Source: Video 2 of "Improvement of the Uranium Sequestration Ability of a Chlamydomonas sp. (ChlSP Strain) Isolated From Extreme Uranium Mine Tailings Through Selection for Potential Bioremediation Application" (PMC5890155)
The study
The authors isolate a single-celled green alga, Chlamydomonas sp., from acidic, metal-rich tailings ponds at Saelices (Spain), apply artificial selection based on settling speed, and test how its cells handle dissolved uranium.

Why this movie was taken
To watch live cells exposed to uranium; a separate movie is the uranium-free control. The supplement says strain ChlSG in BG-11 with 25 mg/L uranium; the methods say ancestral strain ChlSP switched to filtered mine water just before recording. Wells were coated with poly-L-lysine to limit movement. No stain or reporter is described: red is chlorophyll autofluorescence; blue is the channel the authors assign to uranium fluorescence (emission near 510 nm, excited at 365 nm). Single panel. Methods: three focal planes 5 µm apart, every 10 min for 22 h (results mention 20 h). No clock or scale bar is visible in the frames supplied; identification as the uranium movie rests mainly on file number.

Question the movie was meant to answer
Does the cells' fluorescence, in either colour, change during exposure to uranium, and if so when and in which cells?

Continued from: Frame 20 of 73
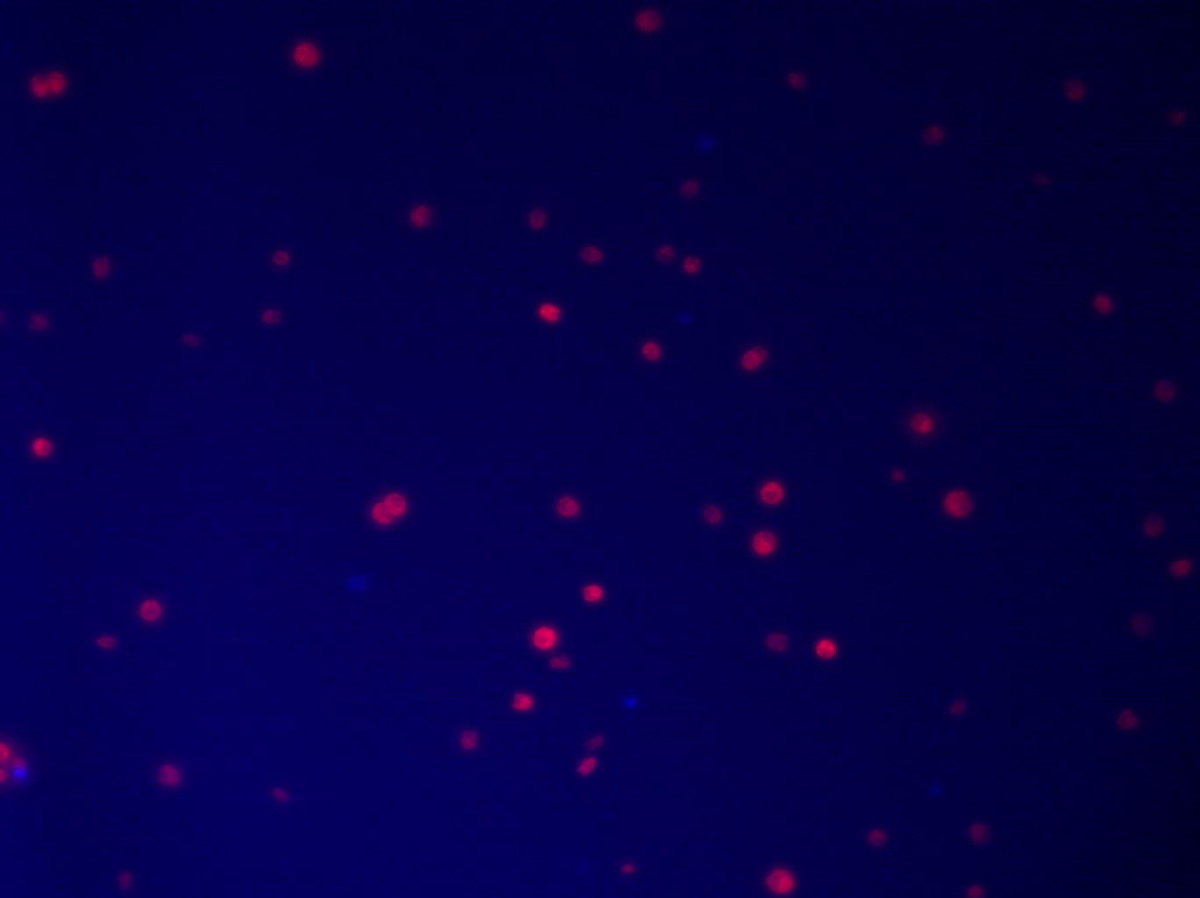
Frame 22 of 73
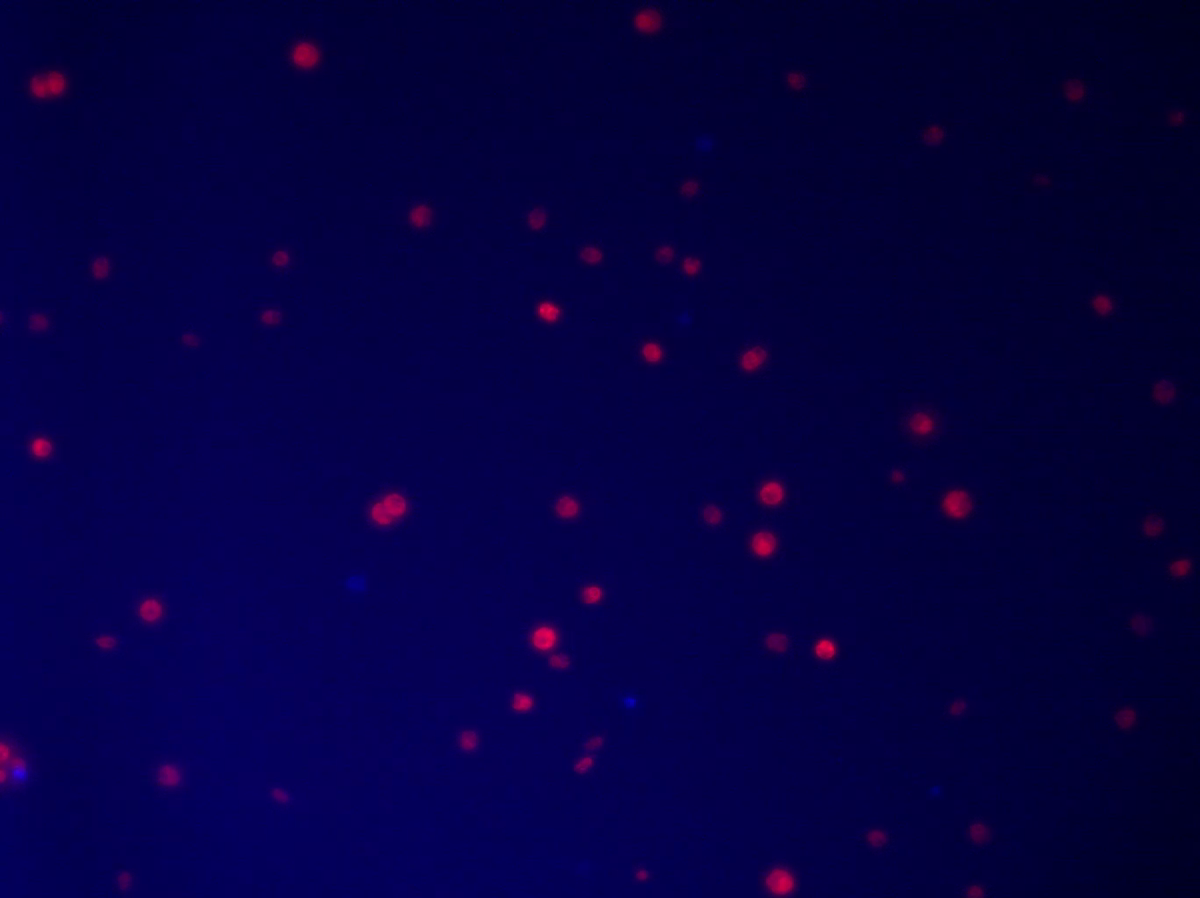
Most cells remain anchored with their chlorophyll intact, and the changes again belong to individual cells. A small cell near the lower edge shifts by about its own width, so it was never firmly stuck. A flagellar beat or a slipping contact could each do this, and flagella are not visible.

The lower of the two elongated bodies below centre tilts further and dims part of the way back while its partner stays put, but a trace of its new uranium-channel signal remains. The cell just above the brightest central one slips back to a dimmer, less even disc, a reversal that fits a chloroplast cup presenting different faces, with changes in fluorescence yield still possible.

Two dim cells near the right edge show a first faint lift in the uranium channel while their chlorophyll signal is unchanged, close to the limit of what can be read. If it persists, the uranium-channel change can come before any change in pigment signal. The lower-left cell stays at less than half its peak chlorophyll signal with its uranium-channel signal intact, so progressive loss is still possible there.

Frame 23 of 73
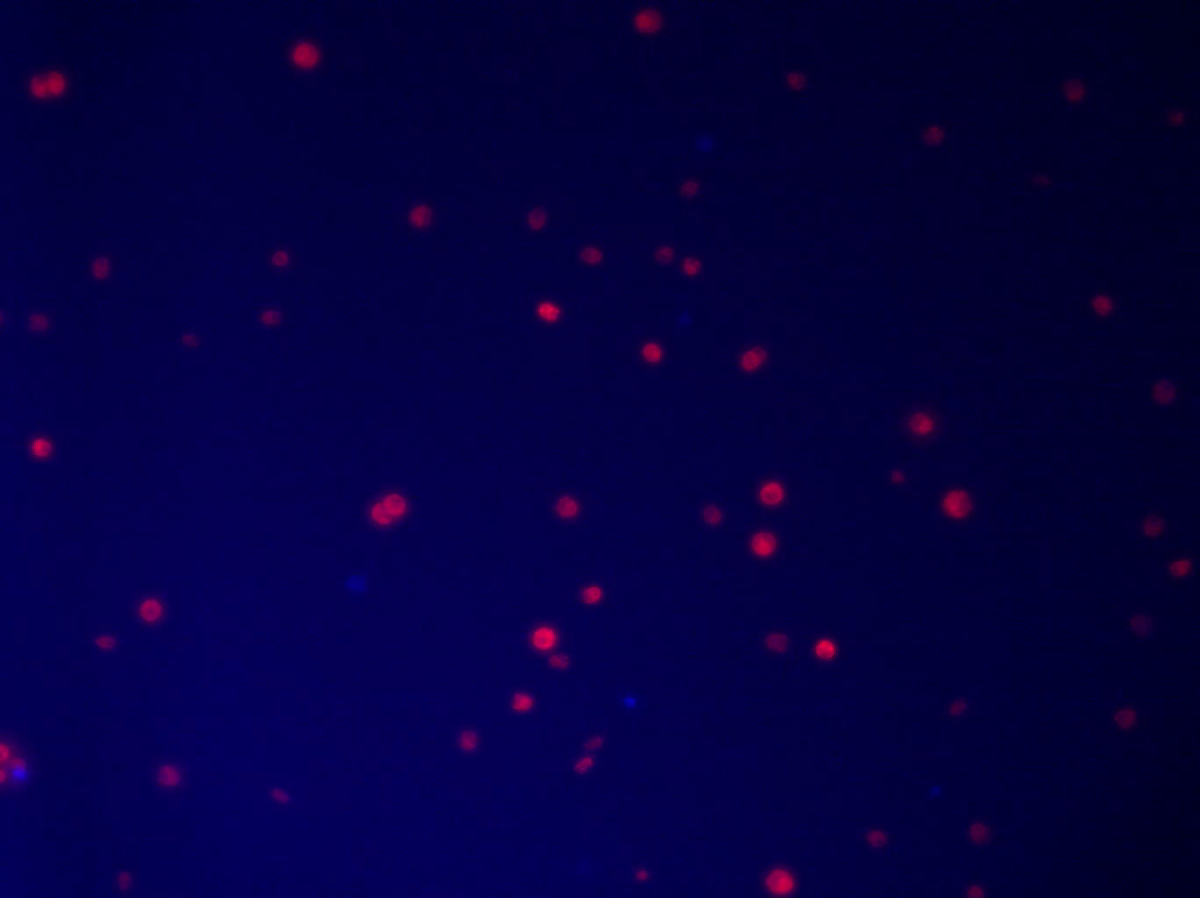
The population cannot have changed over this interval, because this frame repeats the image before it, as most frames of this movie come in near-identical pairs. The stillness of the small cell near the lower edge and of the lower elongated body, which had both just moved, is therefore not a pause in their movement and says nothing about flagellar beats or slipping contacts.

The repeated image does allow a second look at standing relationships. The closely apposed pair left of centre keeps the boundary between its two cells. The uranium-channel body touching the cluster at the left edge is still as bright as at the start, while its pigmented neighbours show no clear signal of their own, so contact with it has not led to detectable transfer or bleaching so far. Binding too weak for this channel to show remains possible.

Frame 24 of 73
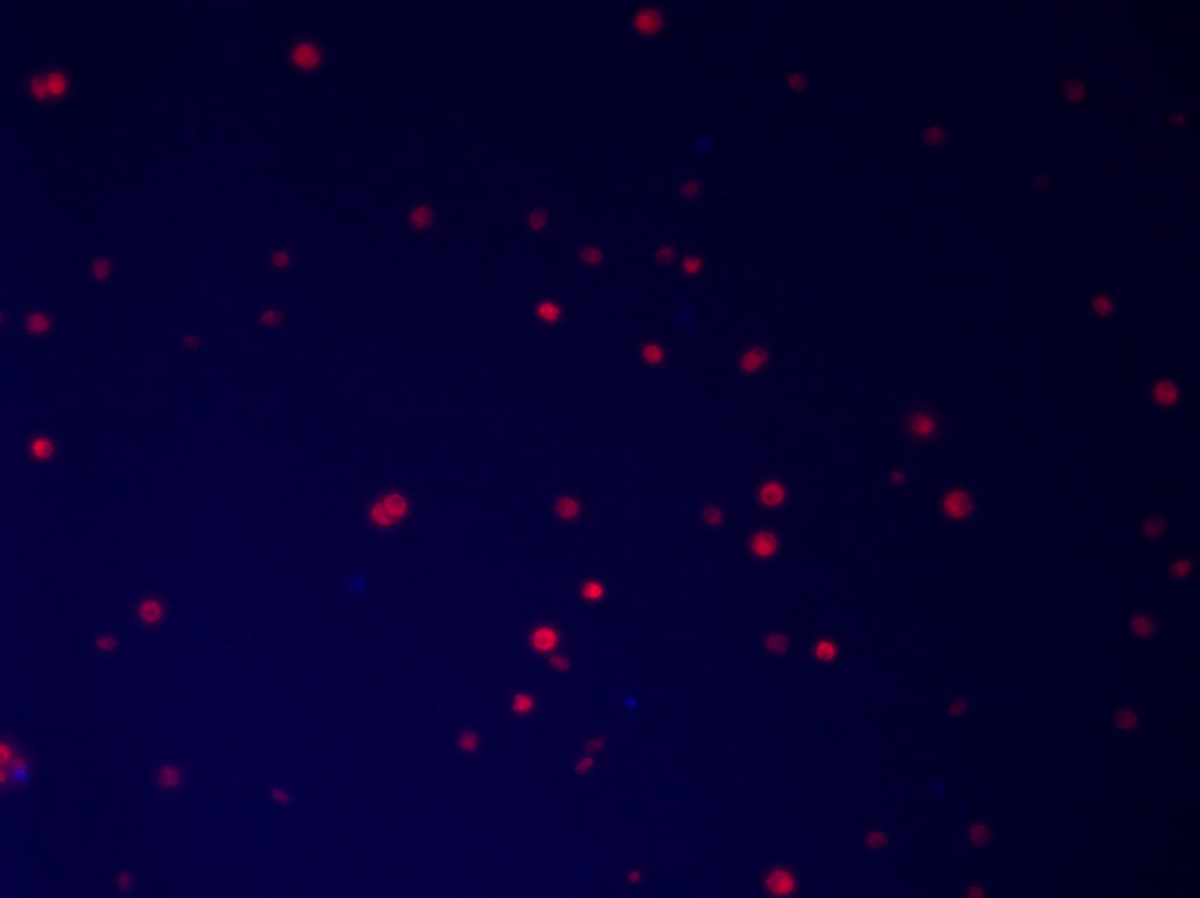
Three anchored cells switch together: one near the right edge, another below it and one near the left edge all nearly double their chlorophyll signal with little displacement, and all now carry uranium-channel signal. The two at the right had shown a first trace of it before their chlorophyll changed. Because the three are far apart and their neighbours barely change, the trigger probably lies in each cell. A turned or refocused cup would not explain why the uranium channel rises with it; a cell whose photosynthesis fails and which starts to bind uranium, or to autofluoresce, would explain both. Chlorophyll itself is unlikely to have been made so fast, so its fluorescence yield has more plausibly risen.

The diffuse uranium-channel signal falls by about a quarter across the whole field, cell-free medium included, and the bodies carrying it dim too. Such a shared drop, with the chlorophyll channel spared, is probably a change in illumination or exposure in that channel. The three cells stand out despite it, so the drop did not create their gain.

The cell just above the brightest central one shifts slightly and returns to its rounder, brighter face without such a gain, and the small cell near the lower edge slips again.

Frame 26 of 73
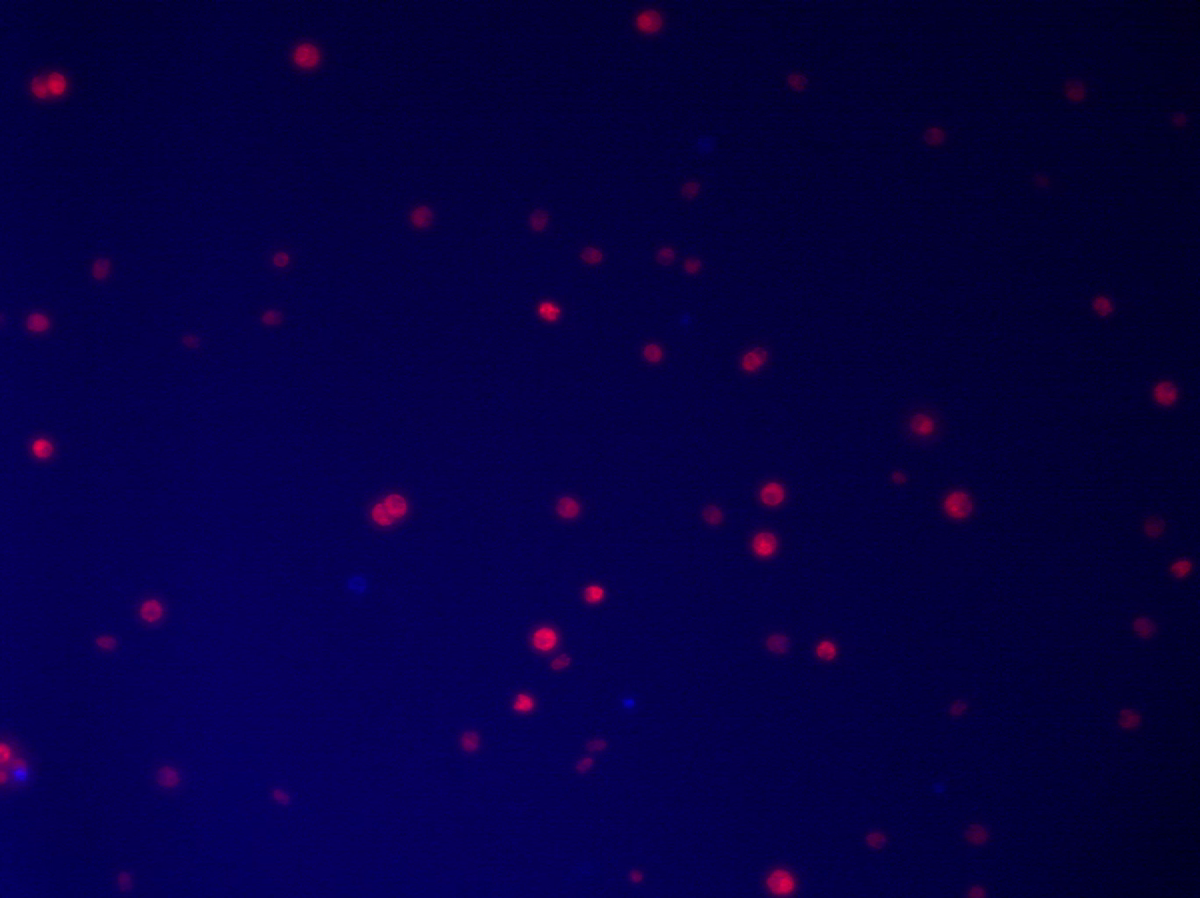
The cells that just switched keep their uranium-channel signal as the diffuse signal recovers across the field, with the medium and the free bodies brightening together. Uranium leaving the medium and returning would not plausibly change everything at once and reverse this quickly, so the recovery supports a fluctuation in illumination or exposure. The three cells keep their lead over the medium through both changes, which fits signal belonging to the cells themselves.

Another cell now joins them: the dim one just left of the small cell that flared earlier stands out faintly in the uranium channel, while its chlorophyll signal has not changed. Loss of pigment cannot be unmasking this signal, because no pigment signal has been lost in the same step.

Chlorophyll is retained in nearly all cells. The right-hand member of the close pair above the centre dims in place while its partner barely changes and neither gains uranium-channel signal, so a turned chloroplast or altered fluorescence yield fits better than bleaching. The cell just above the brightest central one shifts slightly but stays fairly bright, so not every small movement hides its brighter face.

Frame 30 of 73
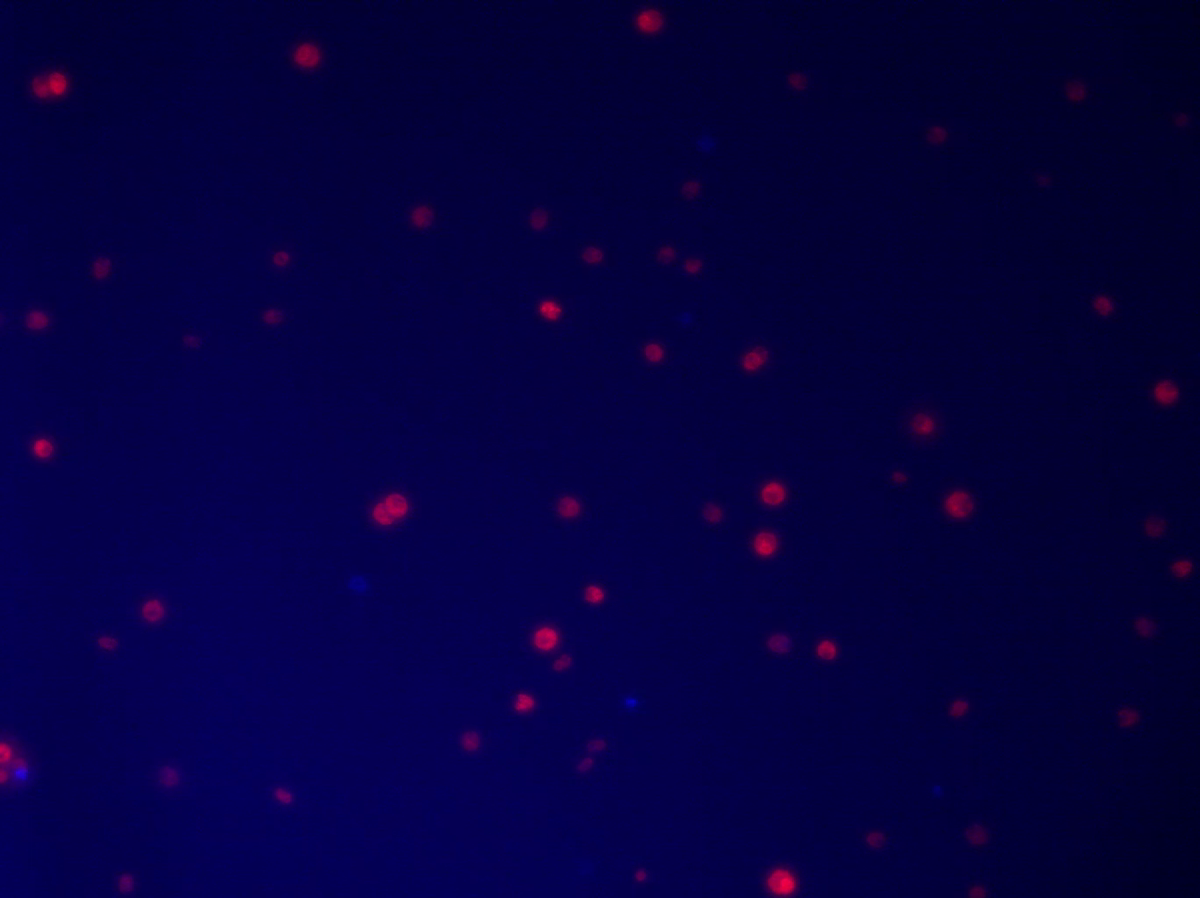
One chlorophyll-bearing cell, just left of the small cell that flared earlier, is clearly gaining uranium-channel signal. Its contrast over the medium nearly doubles again early in this interval and then holds, while its chlorophyll signal stays level. The gain is therefore not pigment loss unmasking older signal; uranium binding or new autofluorescence in a still-pigmented cell both fit.

Smaller gains appear elsewhere. A small elongated cell at the lower left brightens by more than half in chlorophyll early on and keeps the faint uranium-channel signal it had just acquired. One near the bottom left edge gains uranium-channel signal first and brightens in chlorophyll in the last step, and the upper elongated body below centre begins to show that signal too. The larger dim cell at the lower left takes a different turn: its chlorophyll continues to weaken while its uranium-channel contrast stays roughly level, so its look changes because pigment signal is falling.

Nearly all other cells keep their pigment. One at the lower right brightens in the last step nearly in place with little change in the other channel. The cell above the brightest central one slips and dims, so it is still loosely held.

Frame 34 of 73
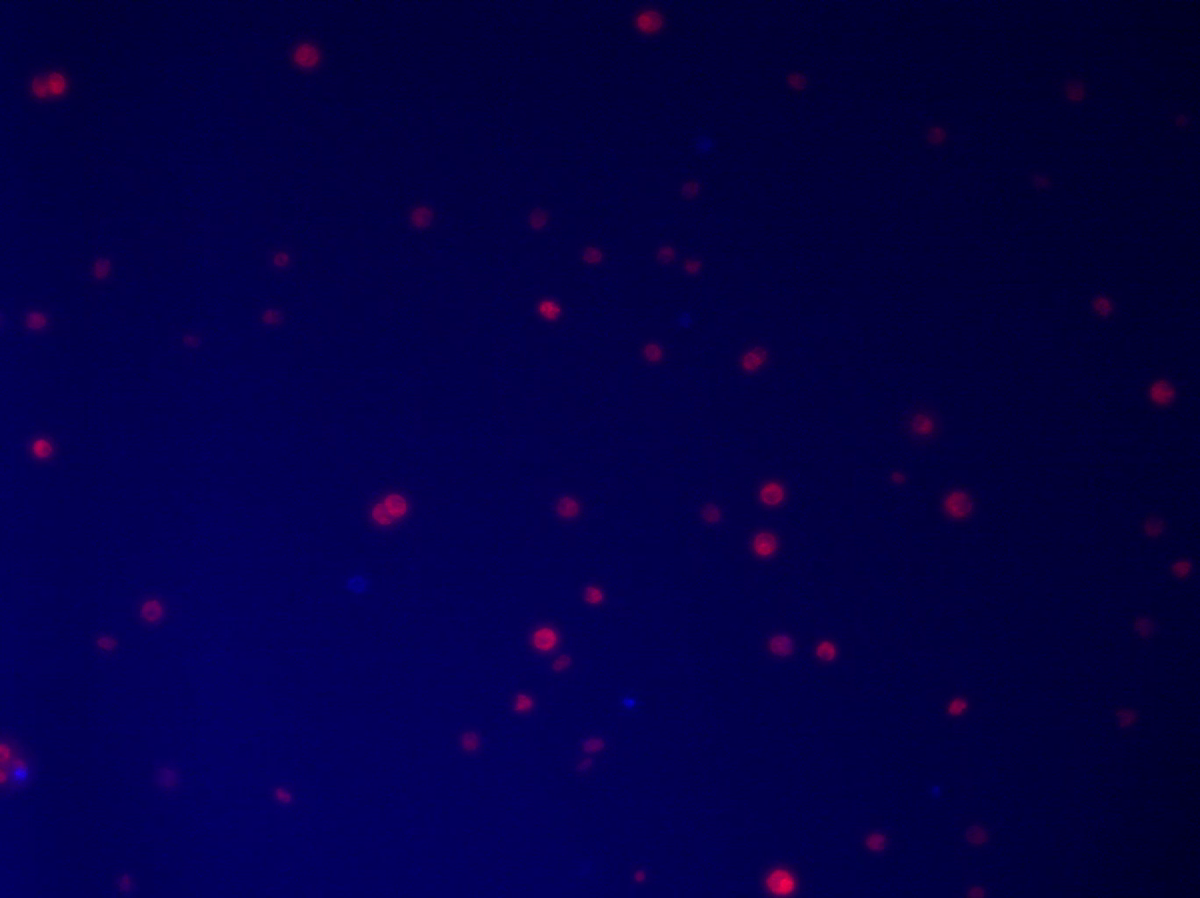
The dim cell at the lower left is the best candidate for real pigment loss. Its chlorophyll signal weakens gradually, without rebounding, to less than a sixth of its peak, while its uranium-channel contrast over the medium holds. The anchored cells above it change much less, so the fading belongs largely to this cell. Sinking out of focus should weaken both signals, so chlorophyll breakdown or quenching fits better, although the blurred disc leaves some doubt.

The cell left of the small one that flared is at an earlier stage of what may be the same course: its uranium-channel signal persists and its chlorophyll signal now starts to rise, well after the uranium-channel gain began. That order rules out simple unmasking by fading pigment. Uranium binding or the autofluorescence of a stressed cell remains possible.

Two more cells show both changes. The upper elongated body below centre brightens in chlorophyll as its partner dims, with its new uranium-channel signal kept, and a small cell near the lower right edge of the population brightens by about three-quarters and gains uranium-channel signal in the last step. Another small cell at the lower right brightens midway and stays bright. Most cells keep their pigment.

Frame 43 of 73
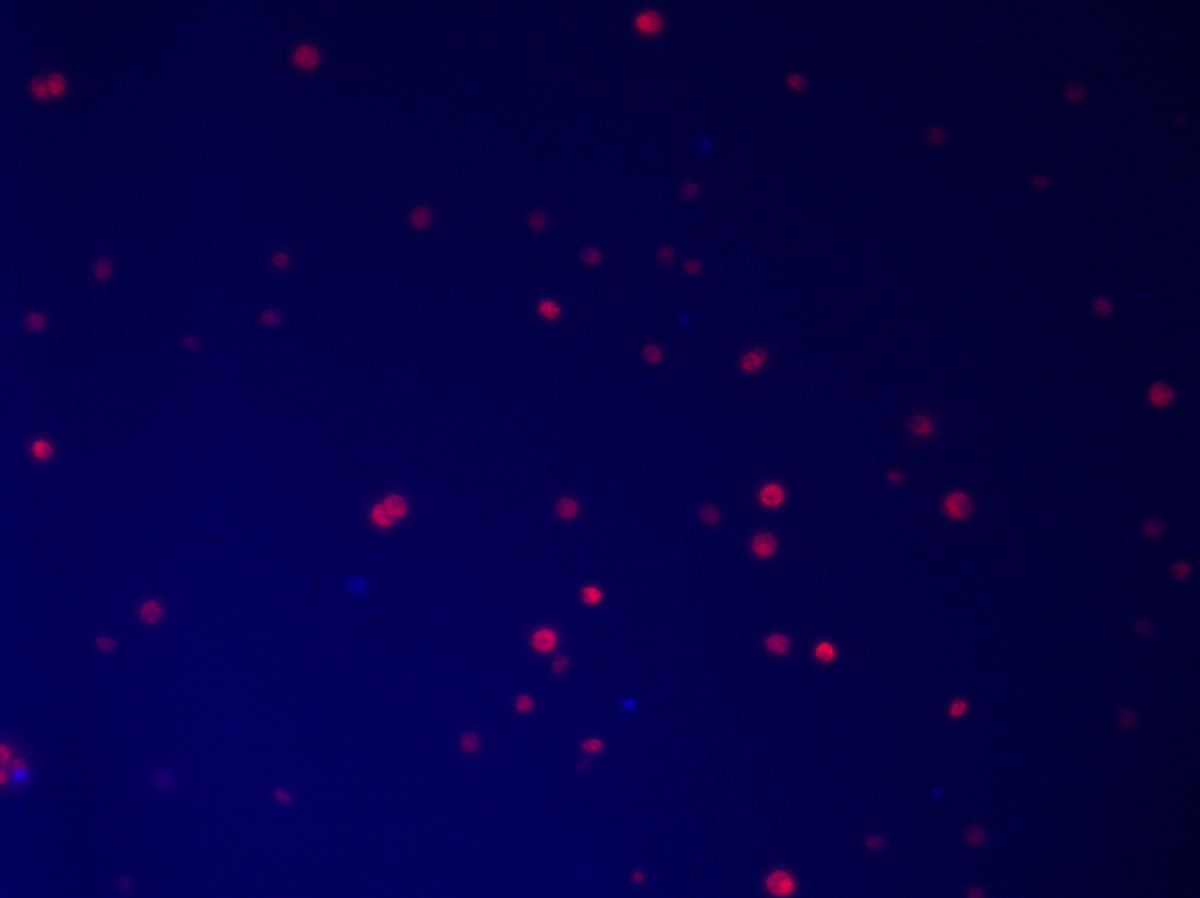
The cell left of the small one that flared earlier now has both signals: its chlorophyll strengthens by about 40 percent early in this interval and its disc sharpens, so it resembles ordinary pigmented cells, but its uranium-channel contrast hardly changes. The ordinary look comes from the stronger chlorophyll signal, not from loss of the other. Fluorescence yield has probably risen in a cell that already changed, although a better-focused chloroplast could add to it.

The dim cell at the lower left goes the other way: its chlorophyll keeps fading until it almost merges with the medium and it drifts slightly, while its uranium-channel contrast persists and is, if anything, a little higher. Sinking out of focus would not spare one signal, so pigment loss or quenching is favoured.

The small flaring cell climbs again in steps to its earlier peak, and the cell above the brightest central one brightens strongly at about the same time. Neither gains uranium-channel signal. That the first can flare, fade and flare again argues against its flare being a prelude to bleaching; shifting orientation or fluorescence yield fits. Most other cells keep their pigment.

